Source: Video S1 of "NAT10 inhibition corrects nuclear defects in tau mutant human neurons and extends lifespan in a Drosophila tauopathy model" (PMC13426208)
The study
The authors grow cortical excitatory neurons from human iPSCs, from people with a dementia-causing MAPT (tau) mutation and from controls, and test what blocking NAT10, for example with the small molecule Remodelin, does to them.

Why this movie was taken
It is one of four example movies of microtubule dynamics, one per cell line. This one is labelled "Non-disease control": neurons from a non-demented person, without the MAPT mutation. Left panel: vehicle (DMSO); right panel: Remodelin, 24 h treatment. The panels show different fields of cells. The grey signal is EB3-GFP, a microtubule tip-binding protein used to track microtubule growth, expressed from a neuron-specific promoter (Synapsin1). Single-plane live confocal imaging, 63x objective, 1 frame per second; the paper's analysed movies cover 150 s. The text labels are on the opening frame and gone by the last. No clock or scale bar is visible in the frames seen, and how file frames map to real time is not stated.

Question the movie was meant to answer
How do EB3-GFP signals move in control neurons, and do they look the same or different with vehicle and with Remodelin?

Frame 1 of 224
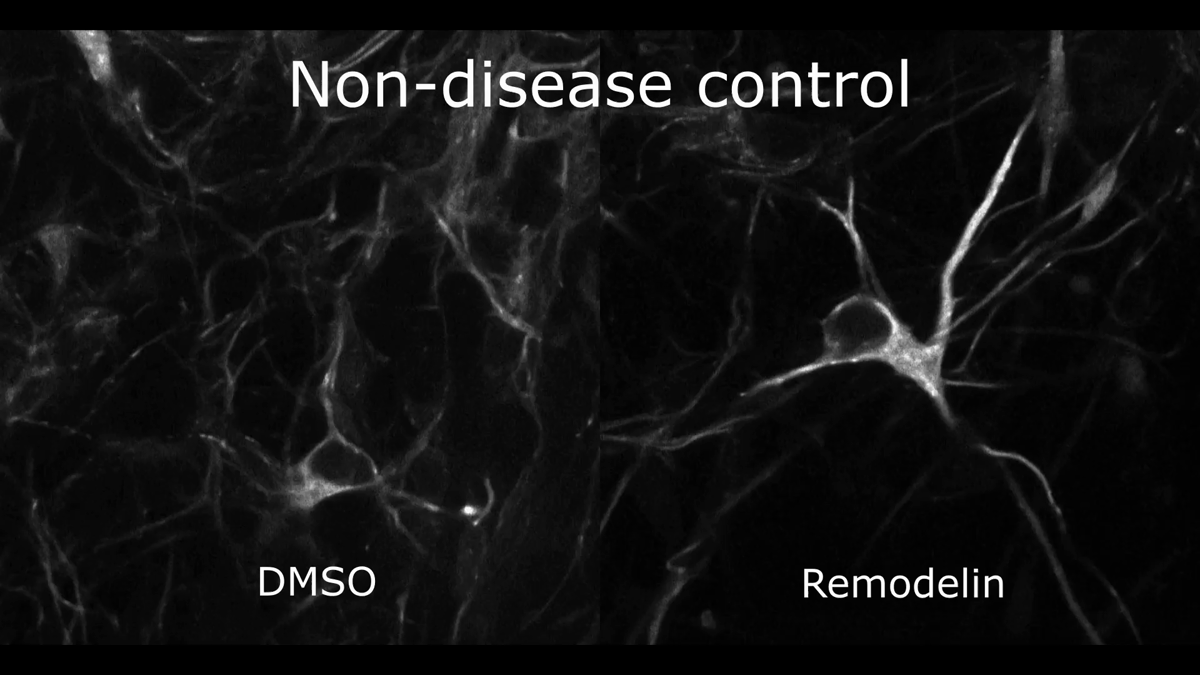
These human cortical neurons keep remodelling the microtubules that support their neurites and carry their transport. Each microtubule grows by adding GTP-tubulin at its plus end, and EB3 binds the freshly added lattice behind that tip, leaving as the lattice matures. A growing end should therefore appear as a moving comet that vanishes when growth pauses or switches to shrinkage. In other neurons, axonal plus ends mostly point away from the soma, while dendrites hold mixed polarity. Tau binds and helps organise this lattice. These control neurons lack the MAPT mutation, so the comparison asks whether 24 h of Remodelin, used to block NAT10, alters microtubule growth without that mutation.

In both conditions, EB3-GFP fills somata and neurites and is largely excluded from the nucleus, the dark round area in each prominent cell body. The vehicle neuron sits in a dense mesh of thin neurites; the Remodelin-treated one extends several thick, bright processes. Short bright specks in both may be growing ends, but one still cannot separate them from bundles or EB3 aggregates, a possibility for the intense spot on a vehicle process. Expression level, focal plane and choice of field could explain the brightness difference, so no drug effect can be read yet.

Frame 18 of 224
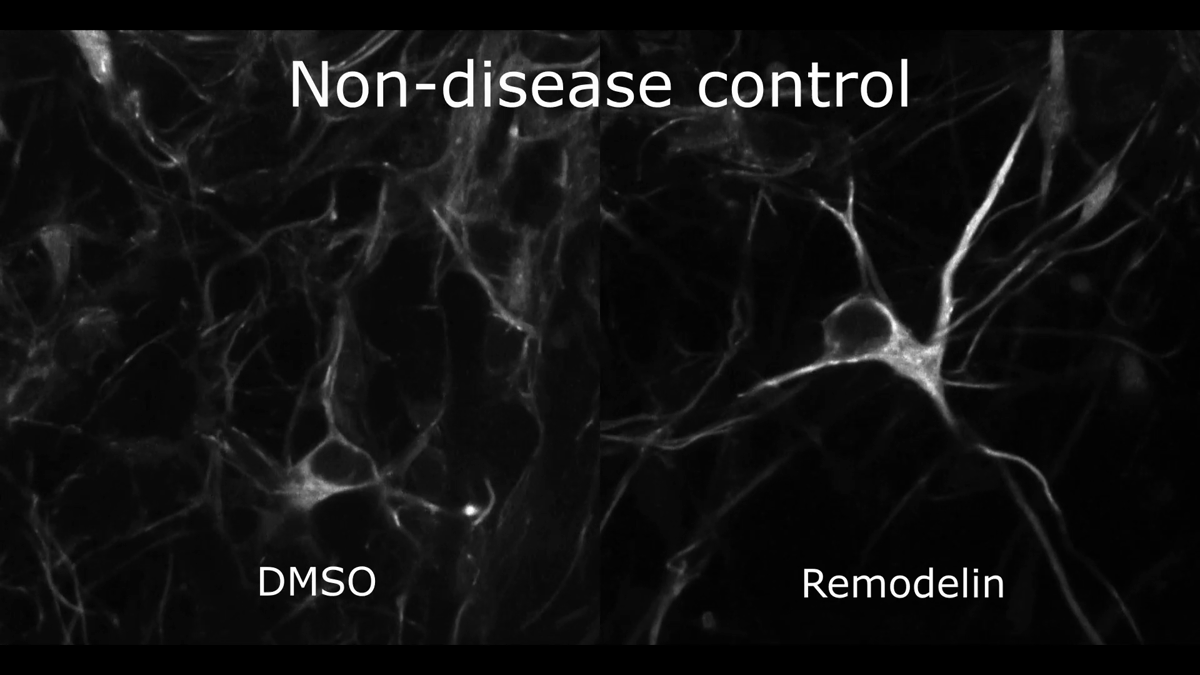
Microtubules are growing in both cultures: EB3 comets advance along neurites whose architecture does not change. In the vehicle field, plus ends run outward along thin neurites beside the soma toward their tips, while on the ascending process one bright end moves away from the soma and another moves toward it. Growth in both directions in one process is the mixed polarity expected of a dendrite, though no marker here identifies it. Each comet covers only a short distance in these roughly 11 s, so from the two end images alone the specks seem merely to fade or shift.

In the Remodelin-treated field, comets also move, around the dim neighbouring cell and outward on the process that leaves the nuclear side of the soma. The faint short fork near that neighbour becomes clearer because EB3 advances into one of its arms, so a plus end growing toward the tip fits better than a moving fine process. The soma is too crowded for most ends to be separated. The intense spot on the vehicle process stays put, which argues against a growing end and makes an EB3 aggregate or a swelling more likely.

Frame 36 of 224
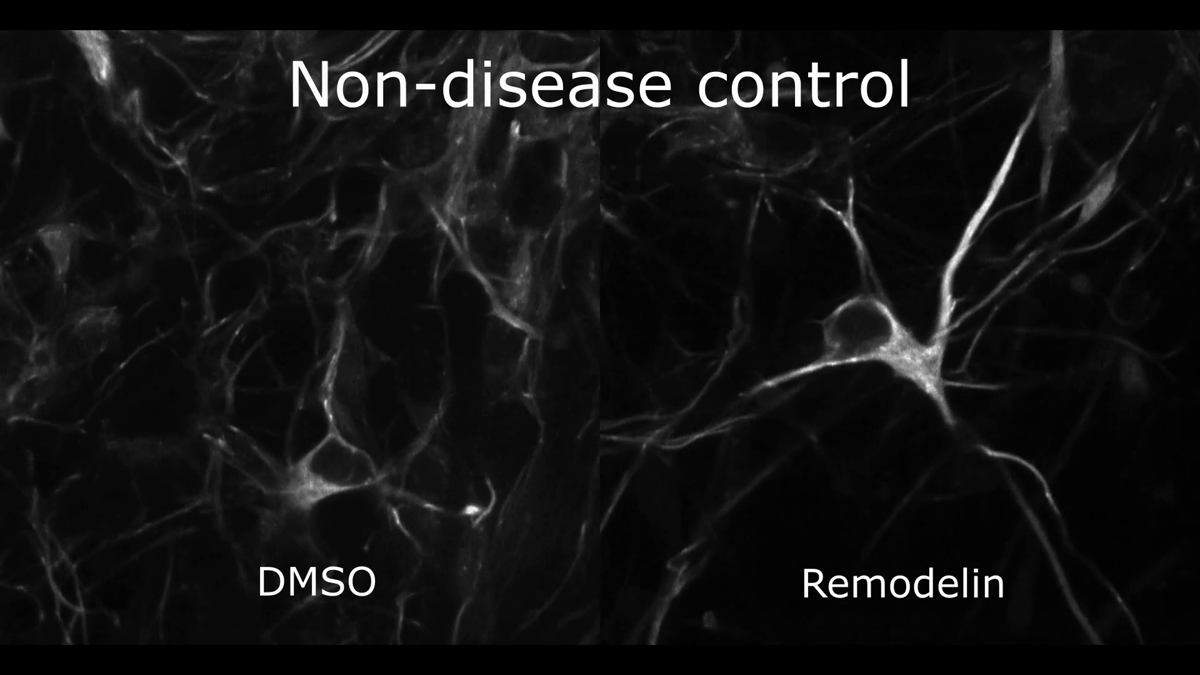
Plus ends keep growing inside neurites that barely change shape, and their direction now gives clues to microtubule orientation. In the vehicle neuron, a comet on the process that carries the intense spot moves away from the spot toward the soma, and another advances along the branch just below that process. Comets on the thin neurite beside the soma continue outward. Opposite movements in neighbouring processes cannot come from focus drift or a shift of the whole field. The intense spot itself keeps nearly constant total signal and position, so its slight change of outline is no evidence of EB3 dispersing; a stable accumulation or swelling still fits.

In the Remodelin-treated neuron, a comet creeps outward along one arm of the fork, and others advance slowly along the thin neurites that converge on the soma, heading toward it. Those neurites may belong to the neighbouring cell, so the direction need not be retrograde for their owner. Small bright points in the soma rearrange, but overlapping ends hide most single paths there. Growth clearly continues under the drug.

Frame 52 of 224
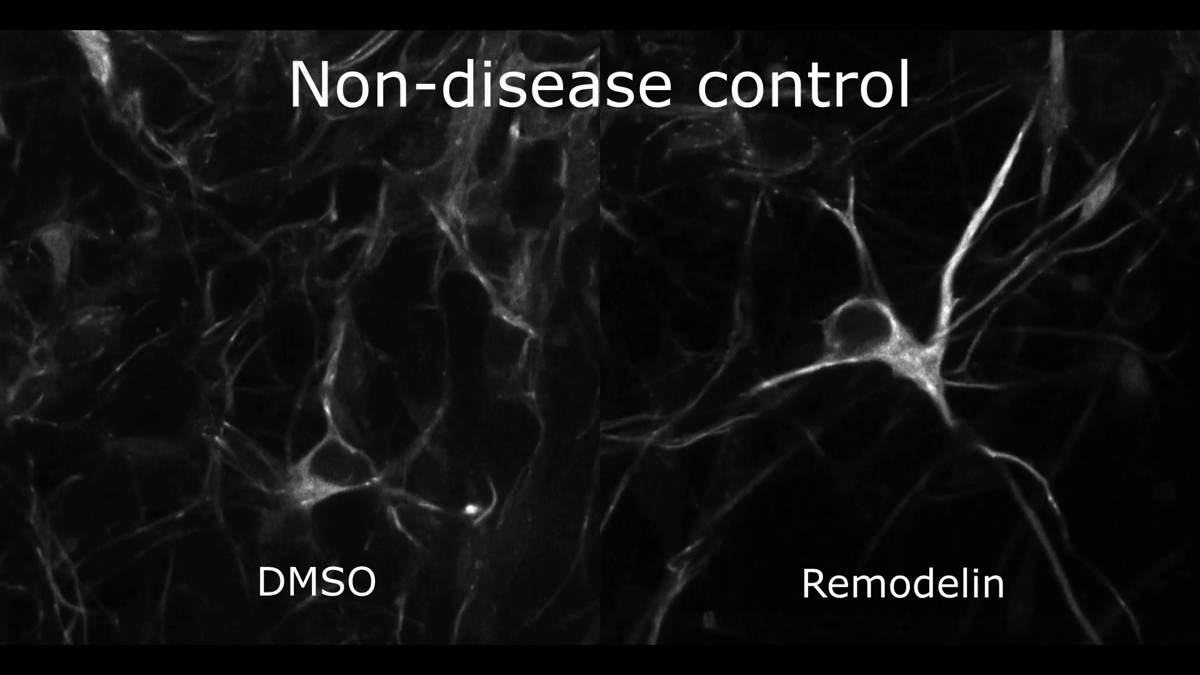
Plus-end growth continues along many neurites of both cultures. On the vehicle neuron's ascending process, one comet that has been moving away from the soma finishes its run while another follows it outward, and short runs toward the soma occur on the same process. Successive ends on one path show repeated growth rather than one bundle coming into focus. Outward comets also keep approaching the end of the visible stretch of thin neurite beside the soma. The intense spot persists with little change in total signal, so it still behaves as an anchored accumulation or swelling.

In the Remodelin-treated field, the small points around the dim neighbouring cell are comets that travel in several directions, as expected where microtubules curve around a soma. Comets also advance outward along the stem of the fork, while on the curved distal stretch of the descending process some run outward and others toward the soma. That process therefore has mixed polarity too. The thick processes and fork hold, with no sign of array collapse. The treated comets advance more slowly than the vehicle ones in these fields, but one field each cannot show that the drug is the cause.

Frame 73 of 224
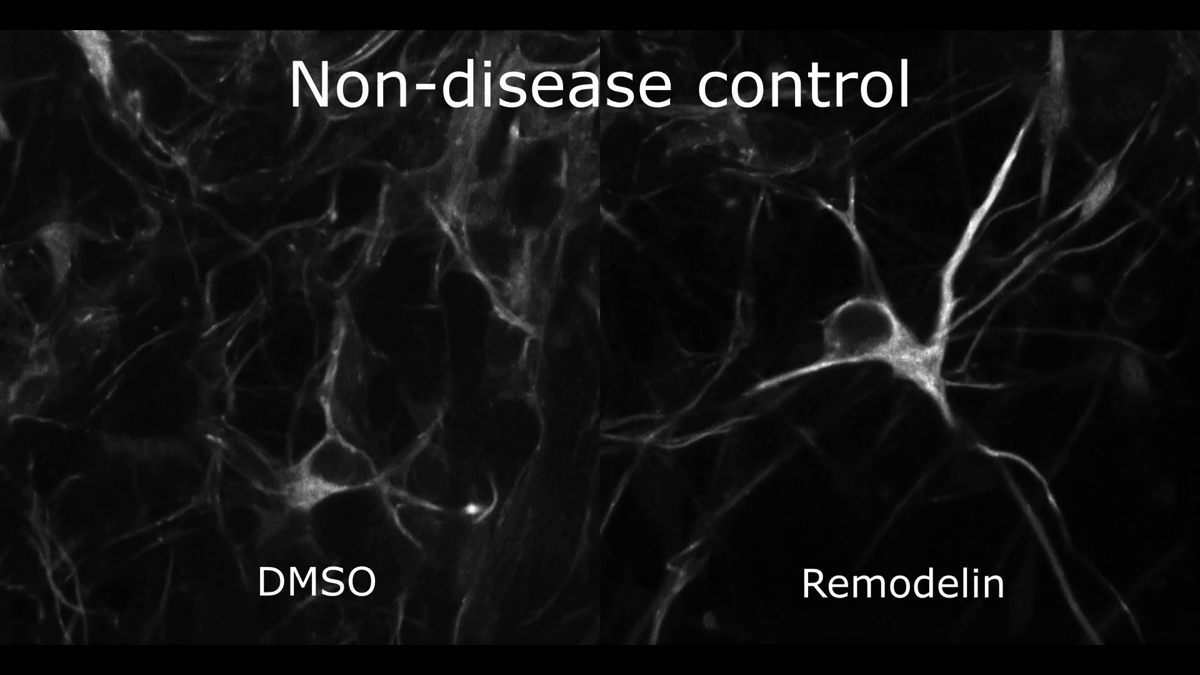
Microtubules extend through a persistent neurite scaffold, with no net growth or retraction of the main processes. In the Remodelin-treated neuron, the bright point now nearing the tip of one fork arm has travelled there: EB3 has crept outward along the arm since early in the movie, and two slow comets converge where the point is brightest. A growing end, or a pair of them, is therefore reaching the branch tip. Other comets follow outward along the fork's stem. The near-continuous signal in the thick ascending process probably combines free EB3-GFP, overlapping ends and, if expression is high, some binding along older lattice, all of which hide single comets.

In the vehicle neuron, a comet keeps moving outward on the ascending process while shorter runs nearby go toward the soma, so the softening specks there are moving or ending plus ends. On the isolated thin neurite away from the soma, where nothing overlaps it, a single comet can be followed for the whole interval. The intense spot remains fixed, unlike any of these.

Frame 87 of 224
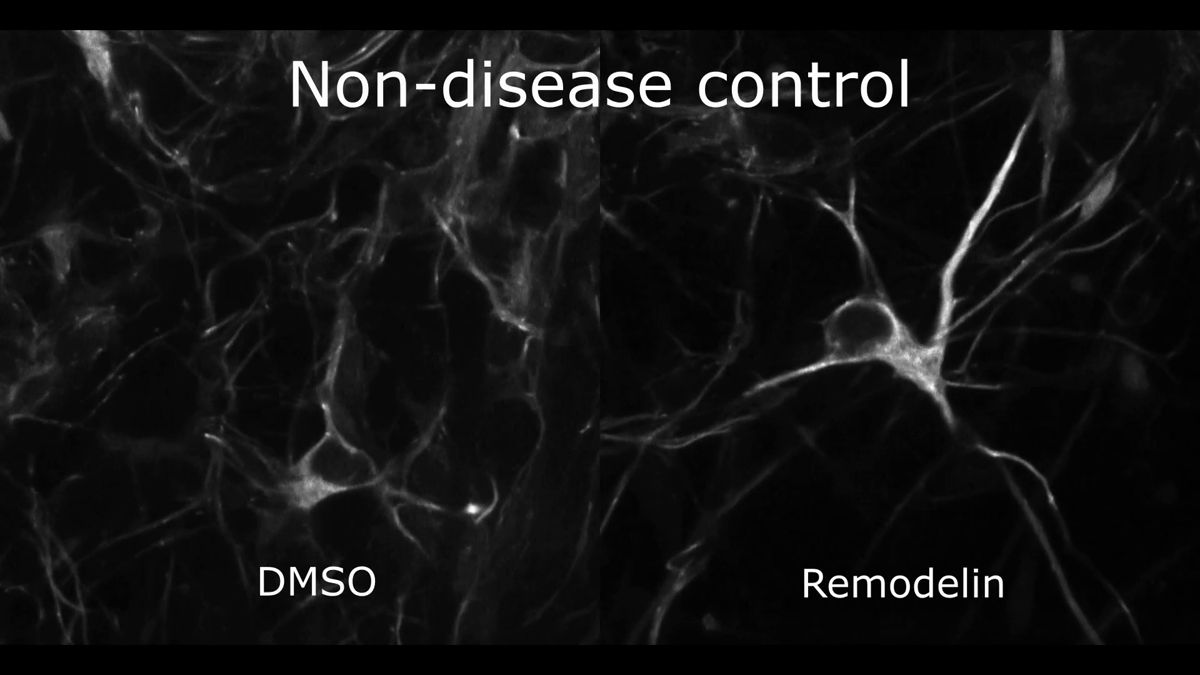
Growing ends continue to advance in both arbors, and in the soma of the Remodelin-treated cell they are dense enough to make its texture change from one moment to the next. The fine bright grains between the nucleus and the process bases reshuffle while the nuclear outline holds. Short-lived growth in many directions through a thin focal plane would produce this. Where the soma opens into the thick ascending process, some ends can be picked out moving outward.

The bright point near the fork tip does not stay still: it keeps creeping toward the end of the arm, only slightly in these roughly 9 s, which supports the reading of a plus end arriving there. Its pace is well below that of most vehicle comets. In the vehicle neuron, comets move outward on the upper ascending process and along thin neurites, so the segments that sharpen or fade are mostly ends entering, leaving or ending growth. The intense spot stays fixed. Microtubule growth is visible under both conditions.

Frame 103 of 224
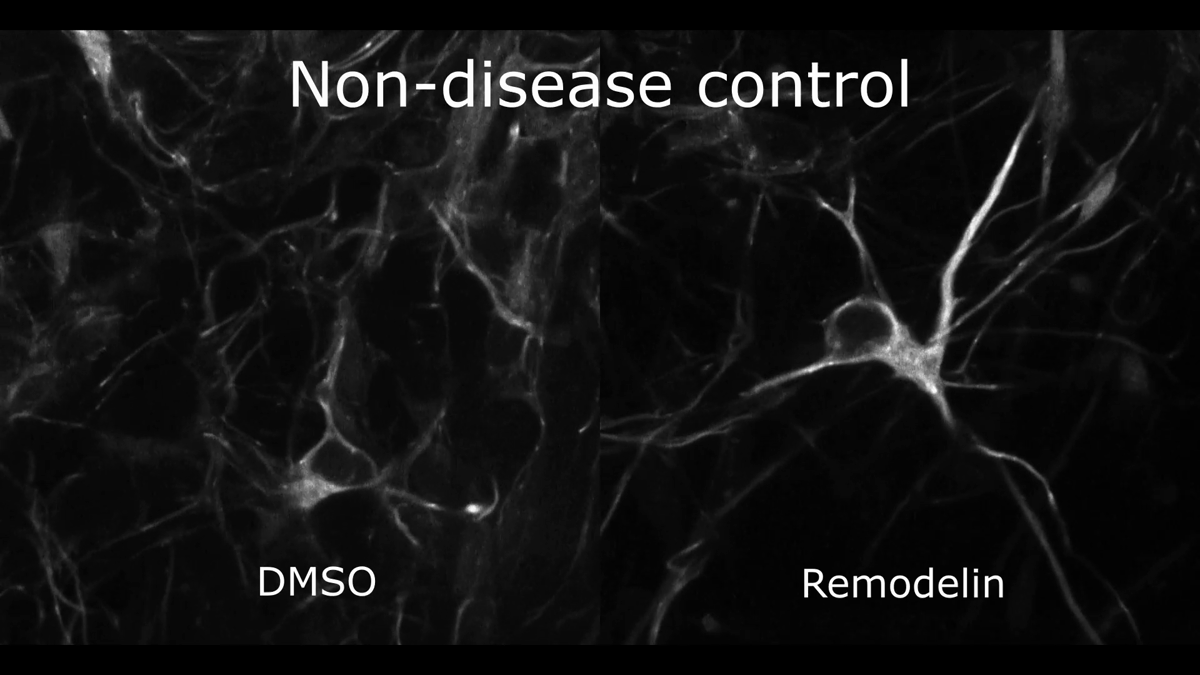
Slow plus-end growth becomes visible at the exit of the Remodelin-treated soma. The brighter point where the soma narrows into the descending process is not fixed: it creeps outward through the neck at roughly a third to half of the typical vehicle comet speed. One microtubule end, or several growing together in a tight bundle, would look like this. It lies where many microtubules converge, which probably makes it bright. Around the dim neighbouring cell, small points make directed runs, some as fast as any in the vehicle field, so growth in the treated culture is not uniformly slow. The soma grain keeps reshuffling between nucleus and process bases.

In the vehicle neuron, a new comet moves outward along the process that carries the intense spot, toward the spot, and others run outward on the thin neurite beside the soma. A second comet follows an earlier one along the isolated thin neurite in the same direction, so growth there is repeated and consistently oriented. The intense spot itself stays anchored with nearly constant total signal; a slight change in outline is not enough to call it dispersal.

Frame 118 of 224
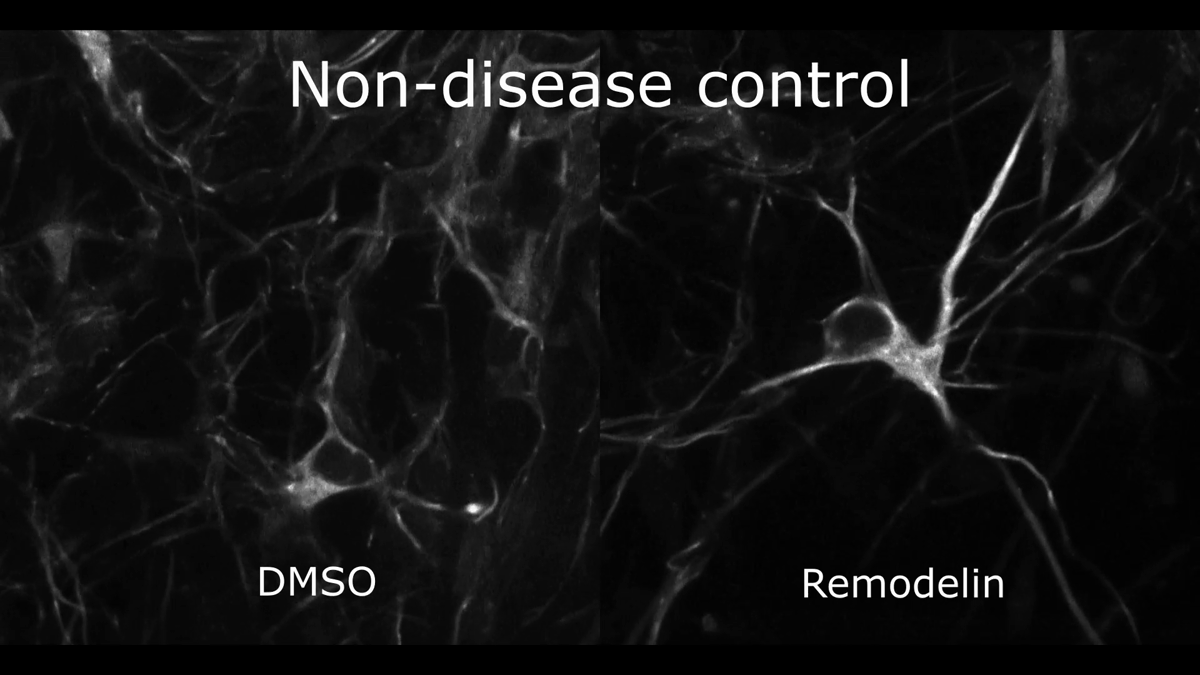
Microtubule ends move on through places that look fixed. In the Remodelin-treated neuron, the bright point at the soma's neck draws out into a streak and continues slowly into the start of the descending process; it loses brightness in the soma because it advances and spreads, not because a standing cluster dissolves. The comet that crept along one arm of the fork reaches the end of that arm and disappears, as expected when an end stops growing or leaves the focal plane. New comets climb the fork's stem behind it. The thick ascending process keeps its outline while streaks change within it, so microtubule loss is not indicated.

In the vehicle neuron, comets on the ascending process again run in both directions, which explains why it seems to soften: bright ends separate, shorten or leave. A comet continues outward on the process that carries the intense spot. Bright points gather at the soma edge, where crowding hides their direction, and the intense spot stays anchored. Directed growth is present in both conditions.

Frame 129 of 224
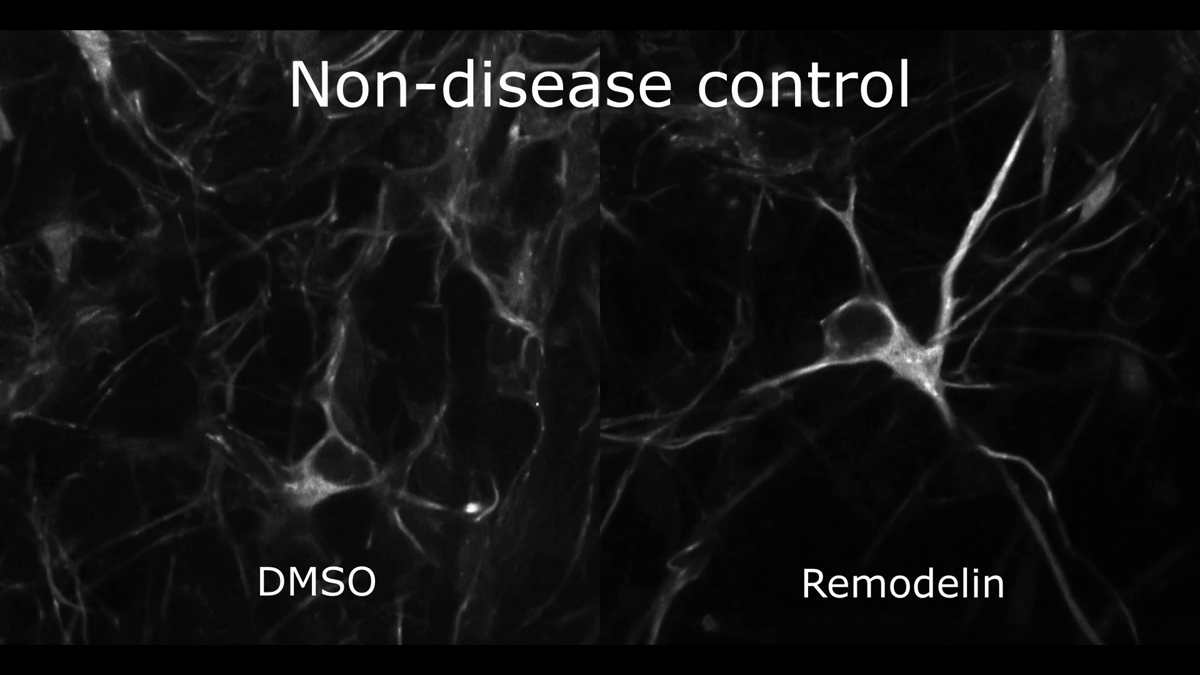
The slow comet at the Remodelin-treated neck has now entered the beginning of the descending process, where small bright points lie in line along its axis. They mark the front of the same outward movement, so a travelling end or bundle of ends fits better than a cluster that vanished and formed again. In the fork, new comets leave the junction into both arms, one of them following the arm whose earlier comet has ended. Repeated outward growth with no clear run back along the stem suggests mostly plus-end-out microtubules there. The soma grain keeps changing, and tiny dark gaps within it may be organelles that exclude EB3-GFP.

In the vehicle neuron, the ascending process looks more beaded because several comets occupy it at once, some moving toward the soma and some away. On the thin neurite beside the soma, by contrast, every run that can be followed goes outward. These two neurites of one neuron therefore differ in visible microtubule orientation. The intense spot stays anchored.

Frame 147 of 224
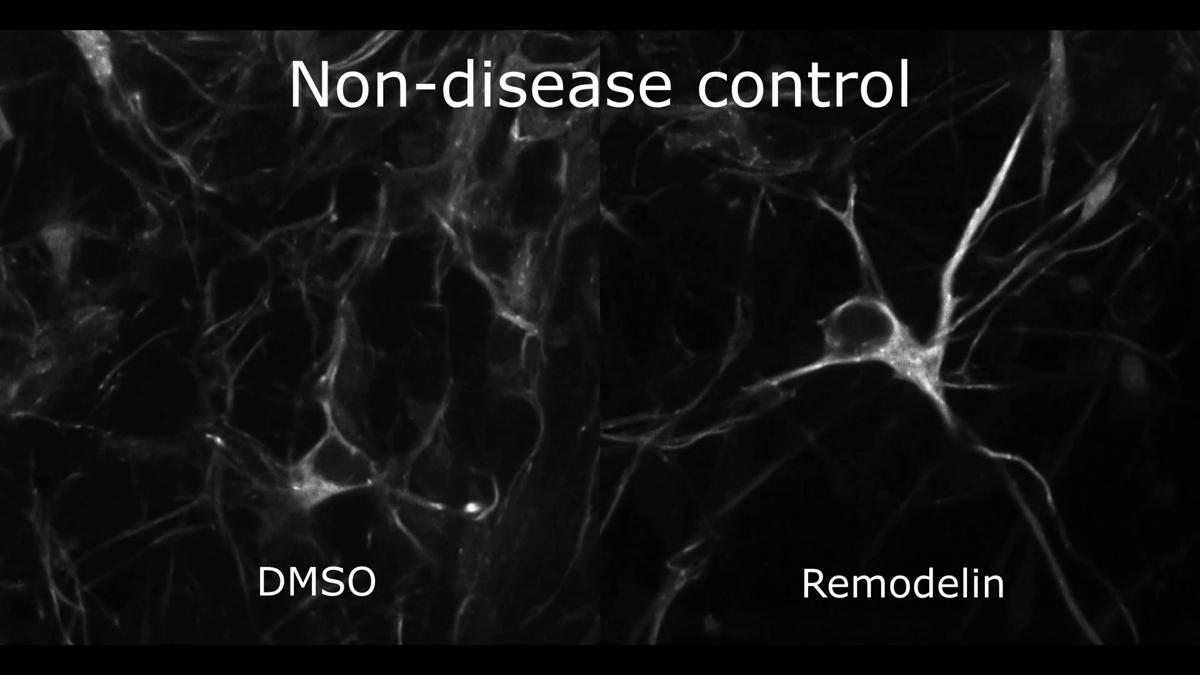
Growing ends enter the processes of the Remodelin-treated neuron. The point that crossed the soma's neck has advanced into the start of the descending process and is no longer in the soma, which explains why the neck blends back into the grain. A small bright site near the base of the thick ascending process also moves outward, slowly, so it too behaves as a plus end despite the bright background. In the fork, comets continue outward along the stem and arms. These runs are slower than most in the vehicle field, but they are directed.

In the vehicle neuron, the bright segment on the thin neurite beside the soma is a place where outward comets arrive: one reaches the end of the visible stretch and fades as others approach behind it. Growth stopping repeatedly near one tip would make a steady bright site from changing microtubules. On the ascending process, a new comet starts outward while another moves toward the soma. The intense spot stays anchored with little change in signal, as a swelling or accumulation would.

